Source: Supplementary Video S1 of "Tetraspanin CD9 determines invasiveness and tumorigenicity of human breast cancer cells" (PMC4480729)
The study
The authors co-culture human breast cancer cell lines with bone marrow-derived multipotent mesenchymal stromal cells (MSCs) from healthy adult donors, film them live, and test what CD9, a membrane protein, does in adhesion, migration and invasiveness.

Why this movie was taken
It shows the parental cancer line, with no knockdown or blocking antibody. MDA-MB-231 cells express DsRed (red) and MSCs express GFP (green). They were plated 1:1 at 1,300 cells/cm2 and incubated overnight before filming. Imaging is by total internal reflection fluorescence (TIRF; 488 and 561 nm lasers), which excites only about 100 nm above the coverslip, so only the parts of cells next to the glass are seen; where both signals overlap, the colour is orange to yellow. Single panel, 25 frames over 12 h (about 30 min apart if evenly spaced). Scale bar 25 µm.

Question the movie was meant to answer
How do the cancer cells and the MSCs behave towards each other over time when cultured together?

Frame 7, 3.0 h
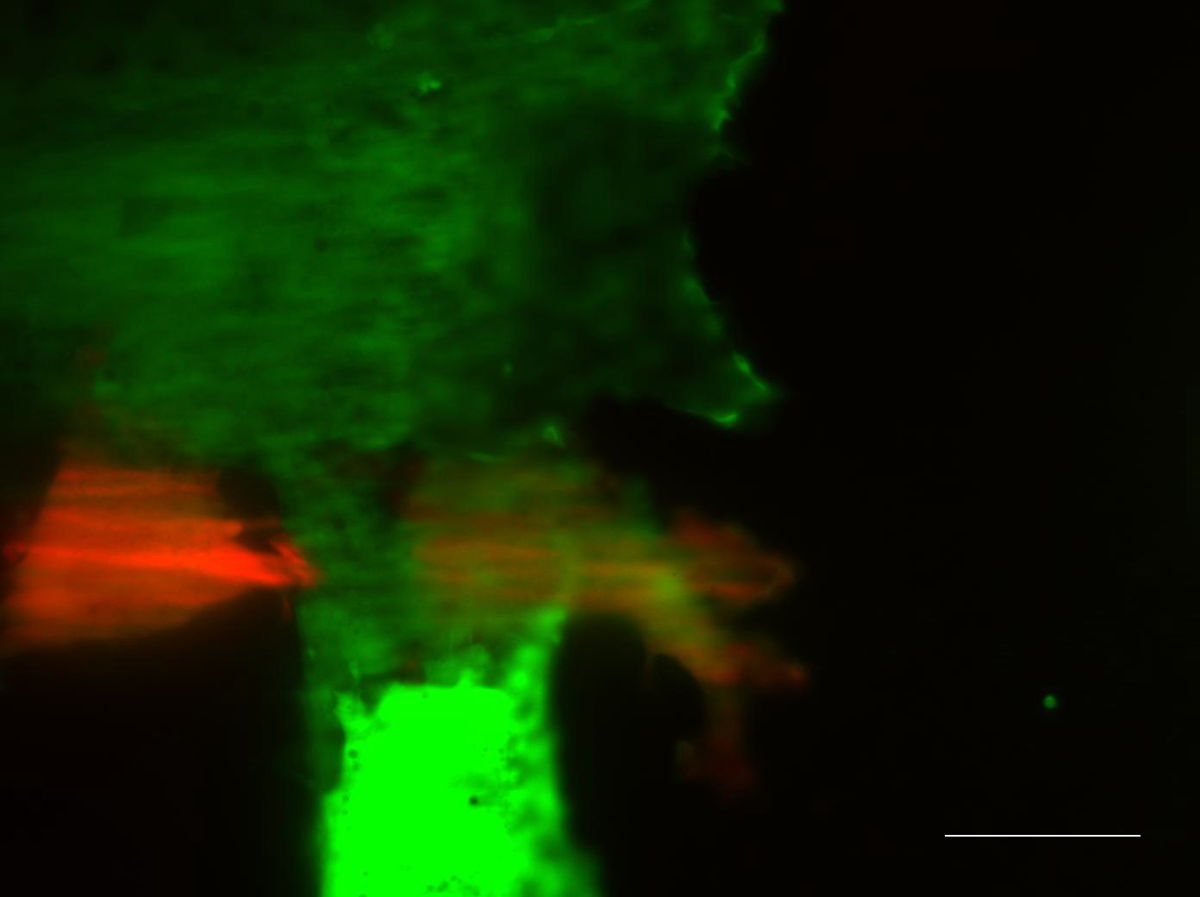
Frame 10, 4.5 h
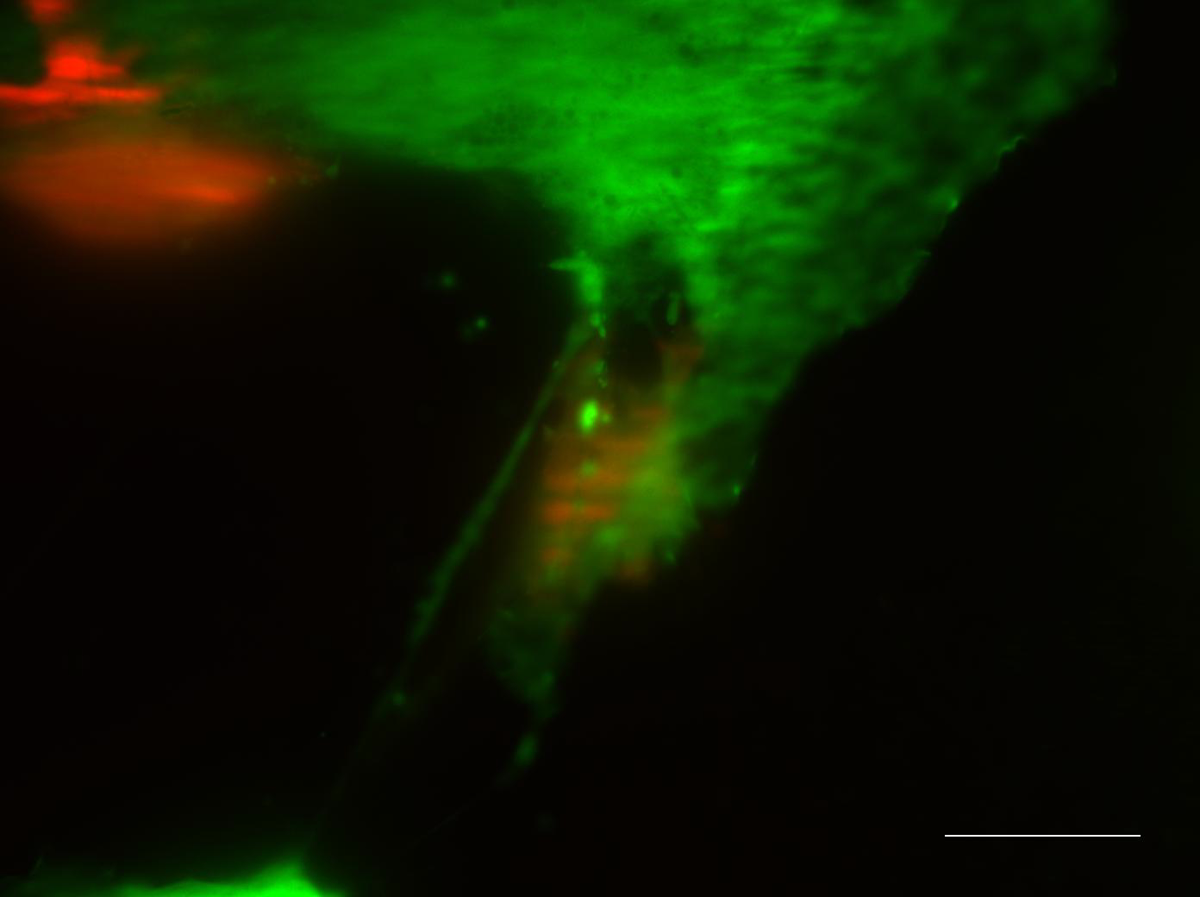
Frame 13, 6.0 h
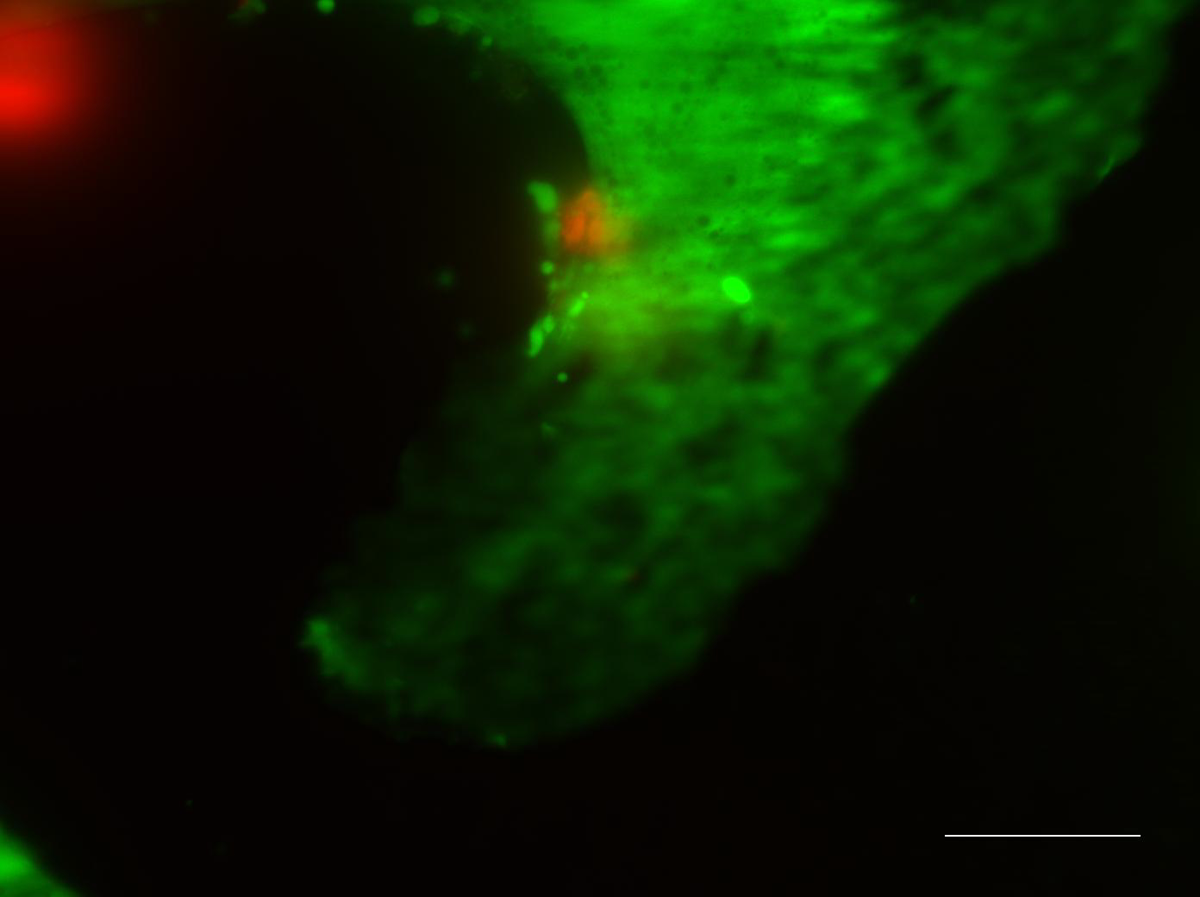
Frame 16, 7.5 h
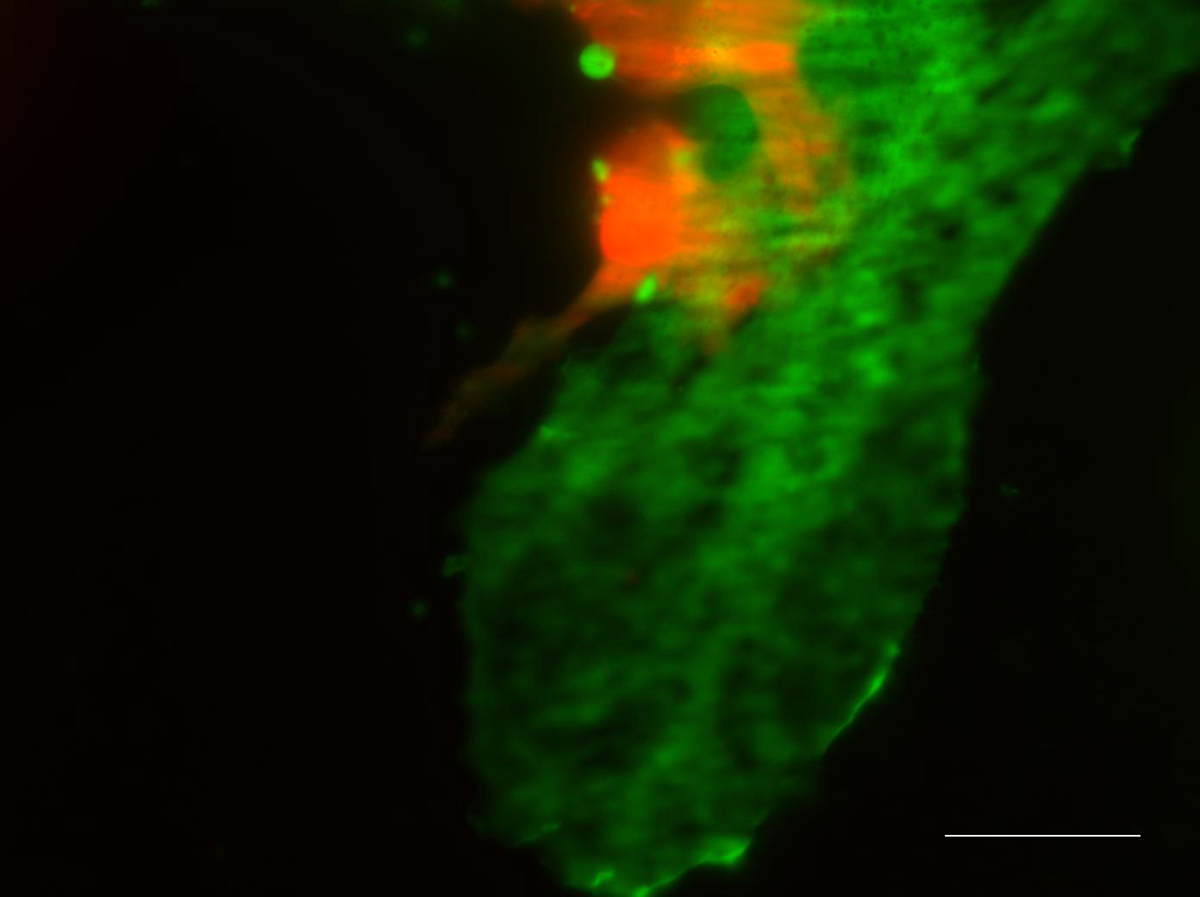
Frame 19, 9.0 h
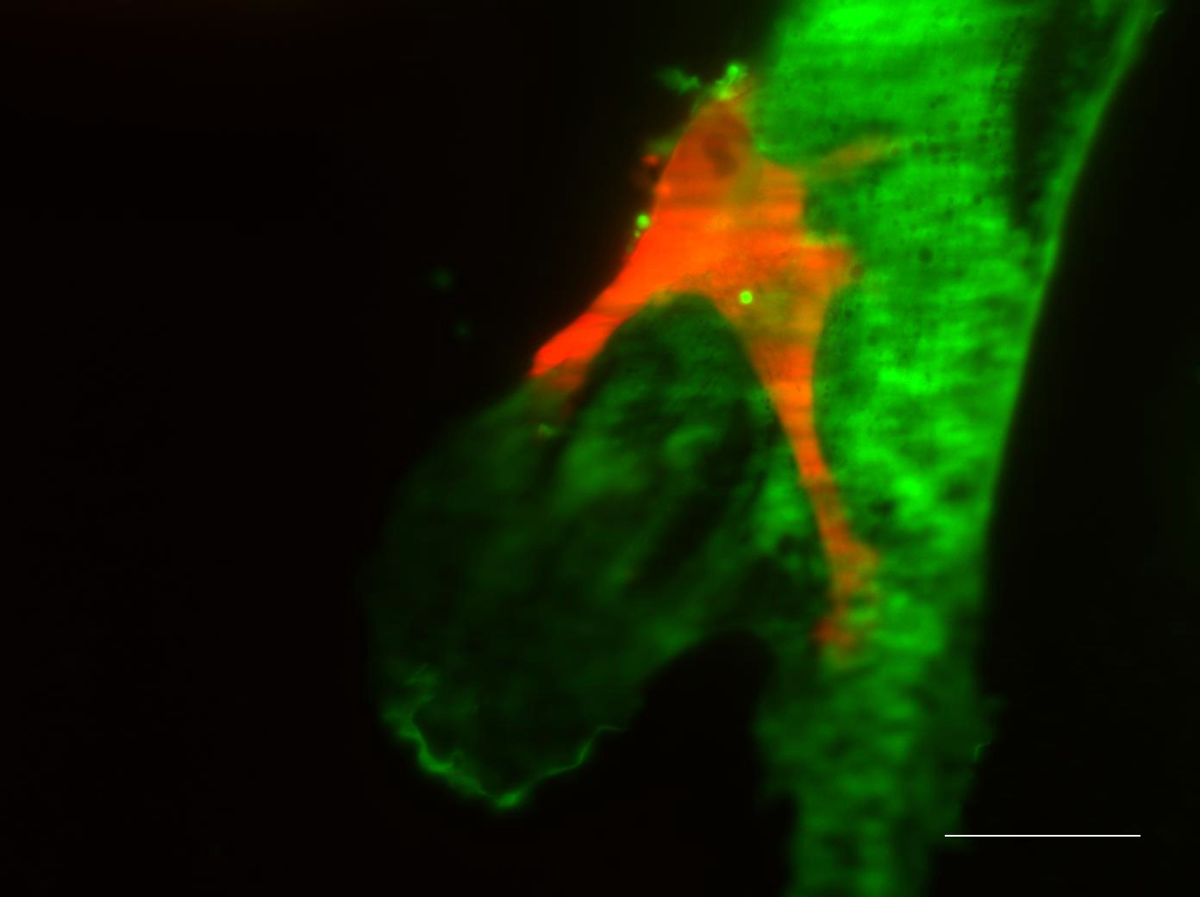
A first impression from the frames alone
The raised cancer cell beside the MSC glows mostly in the GFP channel, while the raised cell away from it glows almost purely DsRed. Seen: as the first cancer cell loses its footprint, its diffuse glow goes from orange-mixed (5.0 h) to strongly GFP-weighted (5.5-6.0 h). The second cancer cell, out of focus over the same period but clear of the MSC, gives a nearly pure DsRed glow. The second cell acts as an internal control: bleed-through or DsRed green emission alone should give both glows a similar ratio. Inference: the extra GFP may be thick MSC cytoplasm bulging around, under or over the rounded cancer cell, a brief wrapping or partial engulfment from which it emerges by 6.0-6.5 h. Simpler options are an MSC perinuclear bulge at that spot, or DsRed saturation in the second cell hiding its GFP-channel share. The notes treat the glow only as a lifted DsRed cell.

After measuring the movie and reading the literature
Green tint over rounded cancer cell: probably overlay
In one event in one movie, a lifted, blurred red cancer cell looks green probably because the stromal cell lying in the same line of sight brightens there for about half an hour; whether the stromal cell wraps the cancer cell cannot be tested in this movie.

Wrapping could not be tested: there is no z-stack, MSC membrane label or nuclear marker, and this is 1 event in 1 of 4 movies.

A red cancer cell pulls its footprint off the glass beside a green stromal cell (MSC) at about 5 h and is seen as a round, blurred glow until it, or another cell, re-spreads from 6.0-6.5 h. The first reader saw the glow turn green while another lifted cell stayed red, and proposed a brief wrapping.

The colour change is real. G/R at the centre goes 1.0, 2.5, 2.8 over frames 11-13; the other lifted cell has 0.32, 0.09, 0.09 and is unsaturated in frames 13-14.

A local green excess is also real. Fitted against a smooth MSC it is 0.52, 1.44 and 0.89 green counts per red count, and 0 of 60 shifted sites matched it in each frame, though one null site reached 1.21 in frame 12. Lifted DsRed alone gives 0.09-0.32 here and 0.24-0.25 in the halo of one rounded S2 cell, so bleed does not explain frames 12-13. The patch is 1.8 times the MSC on its right in frame 12 and 0.94 in frame 14.

What is not shown is that this green comes from around the raised cell. Downward in frame 12 it is a plateau and a step, while red and a synthetic glow decline smoothly; upward it runs on into equally bright MSC. I infer MSC cytoplasm near the glass, thicker or pressed closer, seen with the red glow in one line of sight: about 75%. Against this, the rightward falloff in frame 12 resembles the red halo, and the excess comes and goes with the glow.

The second cell is not a fixed reference: its G/R fell from 0.57 in contact to 0.09 when lifted. The same result limits my reading. If green is more confined to the glass than red, MSC membrane higher up would hardly show, so wrapping stays possible, about 15%.

Why the cell rounded is untested. Division would fit the doubled red area and resembles S2 frames 18-20, but red rises 3-4-fold and identity is unproven.

Figure 2A skips this interval and reads overlap as invasion; Fig 1G shows occasional entosis and Fig 8 uptake of MSC pieces. Nearest outside paper opened is on mitotic entosis. What is left as new is one unexplained local MSC brightening. I file the 'green glow' as probably an overlay artefact.

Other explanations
1. MSC wraps or partly engulfs the cell. FOR: transient excess centred close to the glow, above null in 3 of 3 frames; rightward falloff like red. AGAINST: step edge downward, no red-shaped green halo outside the margin. Not excluded, because green high above the glass may not be seen. About 15%.
2. MSC thick or perinuclear body moving through. FOR: continuous with the bright upper MSC. AGAINST: no nuclear marker, fades by frame 14. A form of the best explanation; cannot be separated from pressing.
3. DsRed bleed alone. Fits frame 11 roughly (0.36-0.52 against 0.09-0.32, slightly high); AGAINST: too low for frames 12-13 (1.44, 0.89).
4. Red saturation of the second cell. AGAINST: frames 13-14 unsaturated, G/R still 0.09-0.15.
5. Cancer cell took up MSC material. FOR: green puncta at the margin; Fig 8D-E and S4 show MSC pieces taken up. AGAINST: lobe falls back by frame 14 after the red cell re-spreads. Under 5%.
Why the cell rounded is a separate, untested question: S2 frames 18-20 look like a division and S1 red area rises from about 43k to 79-100k px, but total red also rises 3-4-fold, so a newcomer or an illumination change is possible and the identity of the cell after 6.0 h is unproven.

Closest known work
Nearest opened: PMC4480729 (source; opened): same movie; reports MSC invasion and occasional entosis. Left over: a 0.5-1 h local MSC brightening at a lifted cell, 1 event, cause unknown.
PMC5505699 (opened at selected passages): mitotic rounding can drive entosis in epithelial cells, adherent cells acting as hosts. Same theme only if this cell was mitotic and enclosed, neither shown here; differs in cells and has confocal z evidence.
PMC8198754 (abstract only): MDA-MB-231-cherry and MSC-GFP fuse into hybrids; stable fusion, not brief contact.
PMC8885815 (title and reference-list excerpt only): transient cell entrapment; lead only.
PMC2678115 (abstract only): DsRed derivatives, one with red and green emission; background only.

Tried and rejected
Raw G/R by object mixes MSC with cell. Halo outside the margin: frame 12 confounded by margin shape. My first reading, no extra green at all, was rejected by checks. My earlier argument that a sharp edge rules against wrapping was weakened: it holds downward, not to the right in frame 12, and green may be blind to height. Synthetic glows were recovered at 2 of 3 sites; the third was low and clipped. One null site reached 1.21 in frame 12 against 1.44 observed. Fine texture did not discriminate; frame 11 is contaminated by puncta. 8-bit compressed video with clipping, so ratios are approximate.

